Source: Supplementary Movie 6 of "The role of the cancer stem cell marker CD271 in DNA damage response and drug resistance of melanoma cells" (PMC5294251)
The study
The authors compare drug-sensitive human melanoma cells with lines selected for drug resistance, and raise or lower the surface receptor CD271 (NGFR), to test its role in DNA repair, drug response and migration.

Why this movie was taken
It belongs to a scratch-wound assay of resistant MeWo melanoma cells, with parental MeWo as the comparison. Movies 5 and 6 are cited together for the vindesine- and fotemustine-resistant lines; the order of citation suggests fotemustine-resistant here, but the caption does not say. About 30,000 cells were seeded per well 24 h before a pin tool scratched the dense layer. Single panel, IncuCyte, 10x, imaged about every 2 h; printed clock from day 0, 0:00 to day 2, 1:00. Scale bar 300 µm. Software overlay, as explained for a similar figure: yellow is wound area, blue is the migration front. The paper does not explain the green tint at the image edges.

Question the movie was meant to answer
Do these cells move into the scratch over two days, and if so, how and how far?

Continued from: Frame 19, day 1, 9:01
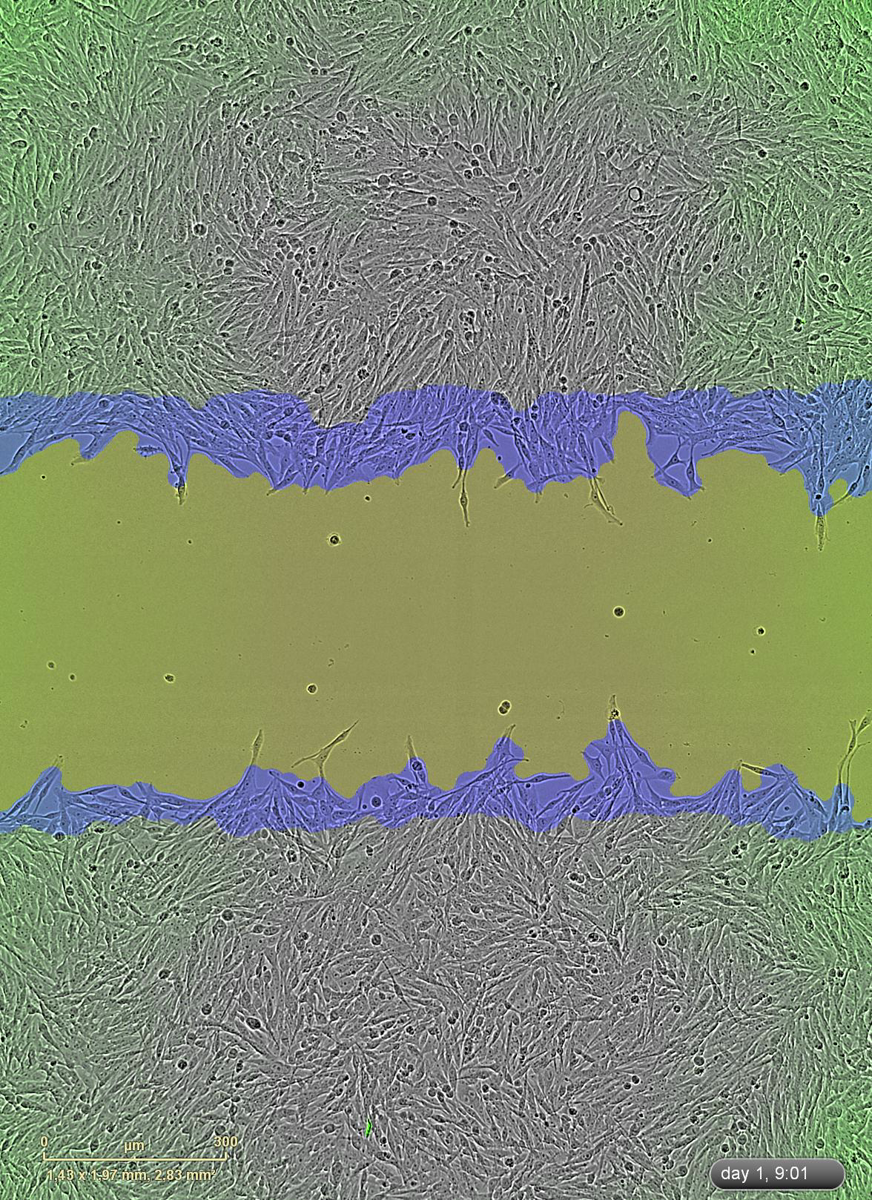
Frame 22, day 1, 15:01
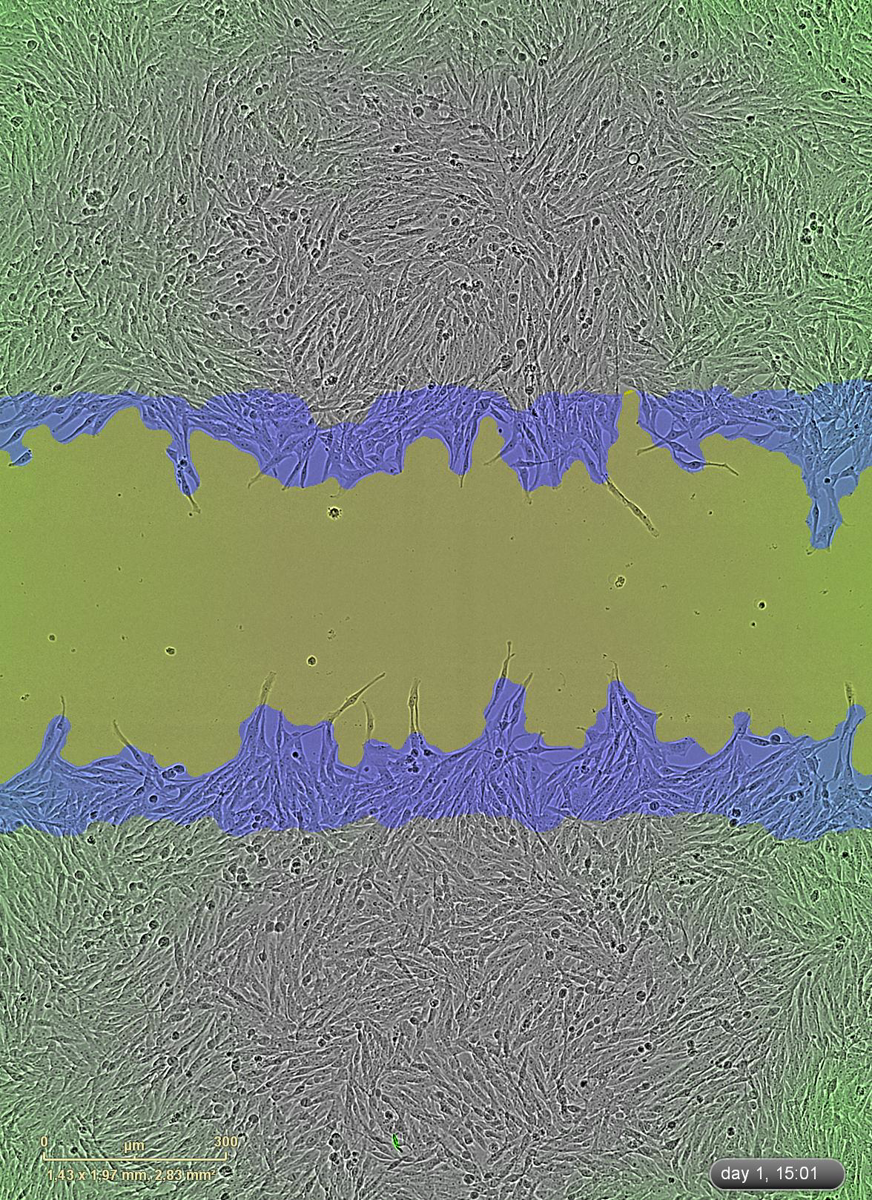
The melanoma cells now visibly divide at the edge while the two fronts continue their slow advance. The round doublet on the second lower wedge is replaced within two hours by a long spindle at its tip, and a second tip soon appears beside it, so division followed by respreading is now the best reading. A round cell beside another lower leader is likewise followed by two slim parallel cells. The upper tethered leader also rounds into a doublet, then two slim cells lie side by side there. Its tip falls back about 45 µm and has not fully recovered, whereas both lower tips keep gaining ground. Division therefore adds cells and only sometimes sets a leader back, probably when the leader itself loses its grip; in other cells focal adhesions come apart at mitotic entry (PMC9106588).

Relative to the round cells in the gap, which shift together by about 45 µm late on, many edges gain 0–40 µm, while the upper hollow stays open. Another upper spindle moves its body obliquely by roughly 90 µm, its rear still tethered. The once-free lower spindle advances, then shortens its rear, consistent with actomyosin contraction.

Another gap cell becomes ragged and stays so, probably dying. Roughly 450 µm remains open between the main fronts.

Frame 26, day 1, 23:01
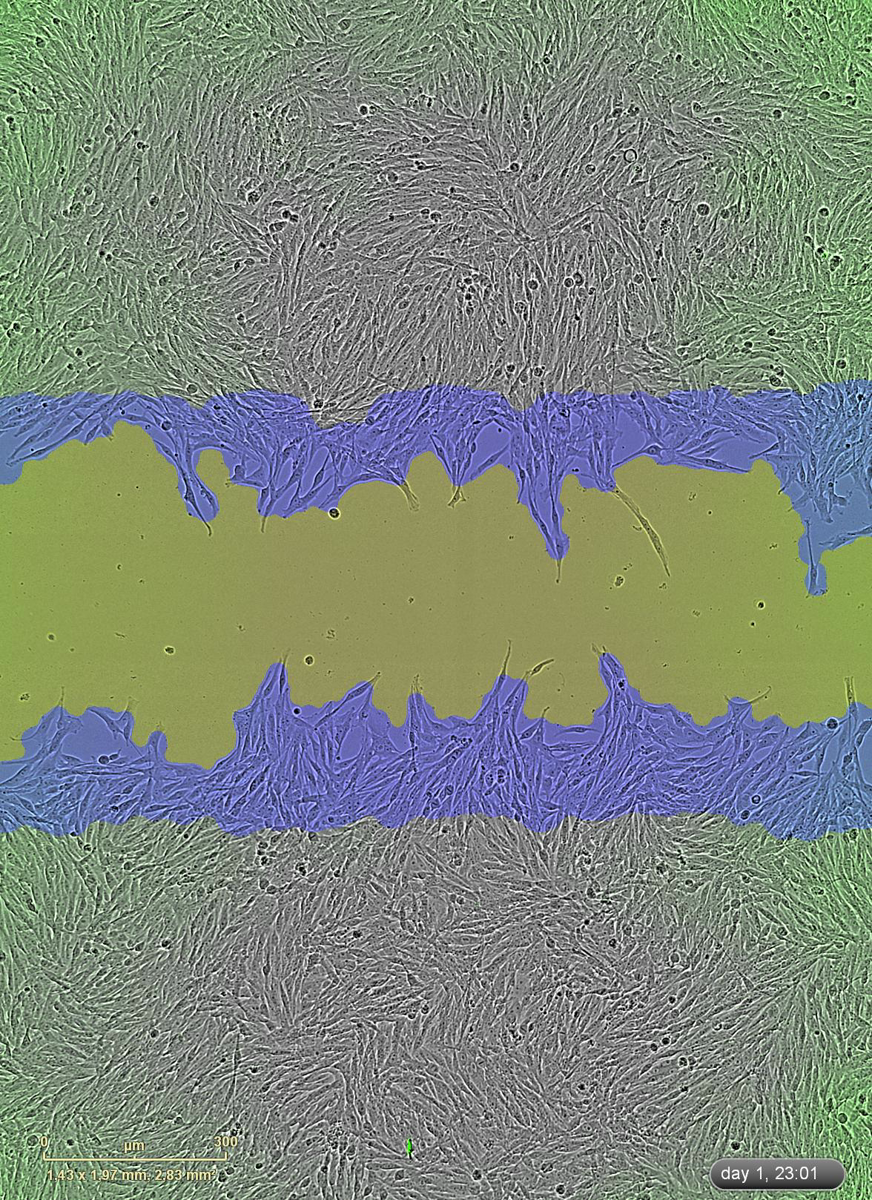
The melanoma cells now advance faster, mainly as files of aligned spindles, the most productive on the upper margin. The gap closes by roughly 10 µm per hour, against about 6 over the first day, and the round cells in it hold position, so this advance is real. In the leading file a small protrusion becomes a multicellular wedge and gains roughly 130 µm in eight hours, with several cells stretched along its axis. Followers probably move along the leaders, though crowding could also push them.

Leading and filling remain separate phases. The nearby tethered spindle moves its tip about 70 µm, mostly in the first four hours, without releasing its rear. Several lower tips nearly stall while neighbours fill in beside them. At the far end of the upper front, another spindle does release its rear and by the end lies alone in the wound. A slim spindle beside one lower wedge looks almost detached. Spindles also bridge an upper hollow, leaving bare substrate behind them that the overlay counts as covered.

Round cells appear at another upper tip, then spread spindles occupy it without the tip losing ground, consistent with division. Roughly 370 µm separates the main fronts, but the nearest opposing tips are only about 120 µm apart.

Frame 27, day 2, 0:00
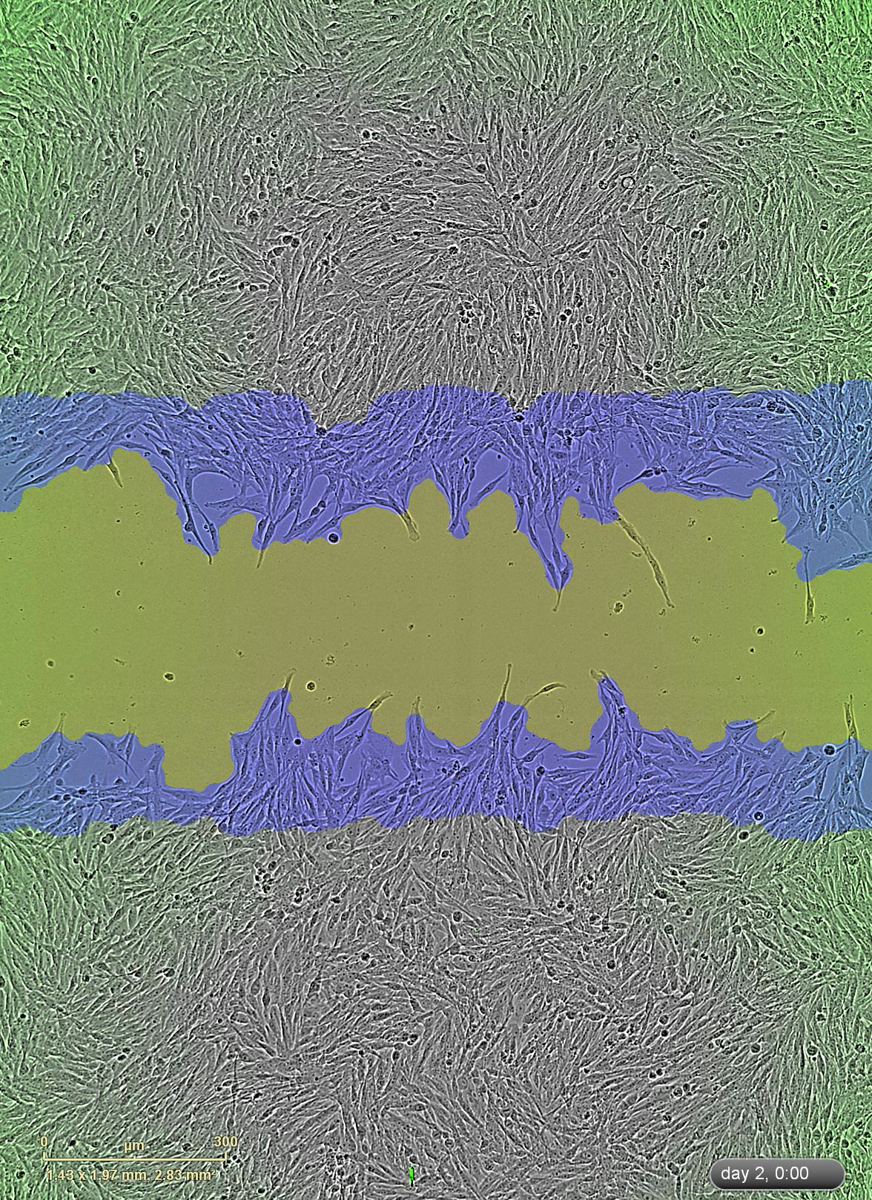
The melanoma cells add little overall in this hour, but a few spindles move their bodies as well as their tips. The round cells in the gap shift together by about 45 µm, so the apparent upper surge and lower retreat are field movement. Relative to them, most tips gain about 0–15 µm, which actin-driven protrusion alone could give.

Activity is spread among many leaders. The productive upper file nearly stalls, with its spindles still stretched along its axis, and the long tethered upper spindle extends about 10 µm. The lone upper spindle also holds its place, still separate from the sheet. So advance probably comes in bursts, as each cell cycles between extending, gripping and pulling up its body.

Two lower spindles show that last step. The slim one that looked almost detached moves body and tip about 20 µm, still joined to its wedge by a thin rear process, and bends along the margin, so its direction remains weakly guided. In another, a cell body comes up to the edge behind a tip that gains about 25 µm. Opposing tips have not met; the nearest remain more than 100 µm apart.

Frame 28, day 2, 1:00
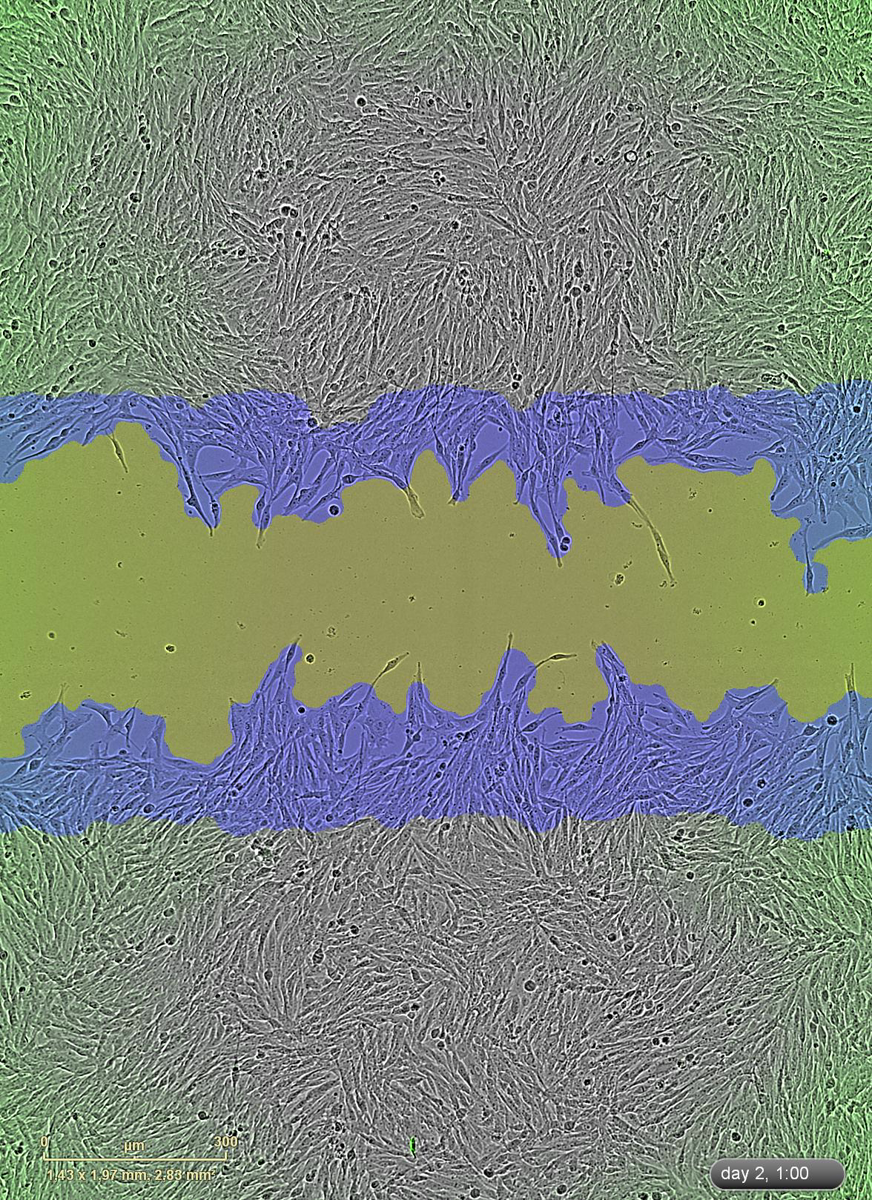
The melanoma cells again divide and migrate side by side at the edge. In the upper file, a spindle next to the leading process rounds up and a tight doublet takes its place, probably a division completed within the hour. The file's tip falls back about 25 µm, repeating the earlier upper setback, perhaps because adhesions weaken as the neighbour rounds, although other edge divisions cost no ground.

Other leaders keep moving. One lower spindle carries tip and body obliquely about 35 µm, drawing its rear into a thin tether, while the one bent along the margin moves body and tip about 15–20 µm, still joined behind. The lone upper spindle stays free but does not advance. Most other tips gain 0–15 µm once the shared 45 µm field movement is removed.

After two days the wound has narrowed on average from about 700 to 340 µm without closing, with nearest opposing tips about 135–140 µm apart. These cells invade slowly, mainly as attached files with a few solo cells, aided by division. Whether resistance or CD271 shapes that needs the parental comparison.

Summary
These resistant melanoma cells advance by protruding, gripping and pulling up their bodies, while cells behind them fill in and division adds more. At 0:00 a bare strip about 700 µm wide separates crowded, rounded edge cells. Over the first 9 h the cells mainly re-spread and extend short protrusions. By 17:01 the cell bodies follow, and the surviving sheet has packed into spindles with fewer bare gaps.

From 19:01 to 21:01 a lower-edge cell pulls ahead with followers behind it. By day 1, 3:02 this has become a broad wedge, a second has formed, and one upper cell lies free. By day 1, 9:01 the cells freed so far have probably regained contact; another upper spindle is free by day 1, 23:01. Edge divisions are best seen from day 1, 9:01 to 15:01, and probably again at day 2, 1:00. Aligned files carry most later advance, in bursts. On average about 340 µm remains open. Integrin adhesion, actomyosin pulling and crowding pressure are inferred, not shown.

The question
The movie answers this partly. It shows clearly that the cells enter the wound: the gap narrows by about 360 µm in 49 h, or 3–4 µm per hour per margin, without closing (compare 0:00 with day 2, 1:00). Closure speeds up, from about 6 µm per hour across both margins on the first day to about 10 in the last ten hours. The cells move mostly as attached wedges and files, with a few solo cells (17:01; day 1, 3:02; day 1, 23:01). The nearest opposing tips come within about 120 µm but never meet. The field shifts repeatedly by about 45 µm under the fixed overlay, so the blue and yellow bands alone mislead; the distances here are corrected for it. Division also contributes, so closure does not measure migration alone. In companion Movie 5 a scratch about 630 µm wide closes in the same time, so if that is the other resistant line, resistance alone does not set the pace. One well, without identified parental cells or a CD271 readout, cannot show what resistance or CD271 changes. In another melanoma line, CD271 knock-down did slow scratch closure (PMC5574914).

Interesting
Division sets back some leaders but not others. An upper tip retreats about 45 µm as its leader becomes a doublet (day 1, 9:01 to 15:01), and another about 25 µm as a neighbour rounds (day 2, 1:00), yet two lower tips keep gaining through similar events (day 1, 9:01 to 15:01). Mitotic loss of focal adhesions (PMC9106588) could explain the retreats. I am confident of the mixed outcome, not of the cause. A nuclear reporter with faster imaging, with and without a division block, would test it.

Detached cells differ in fate. Two regain contact by day 1, 9:01, while an upper spindle stays alone from day 1, 23:01 to day 2, 1:00. The first two may adhere to neighbours, or simply meet them by chance. The contact is fairly clear, the attraction is a guess. Tracking sparsely labelled cells while blocking N-cadherin would help.

The sheet changes from gappy and variably oriented (0:00) to swirling domains of parallel spindles (day 1, 15:01; day 2, 1:00), and local alignment rises over the movie. Wedges might arise where alignment points into the wound. I am confident of the alignment, not of the link. Mapping orientation before wedges form, then repeating on grooved substrates that impose alignment, would test it.

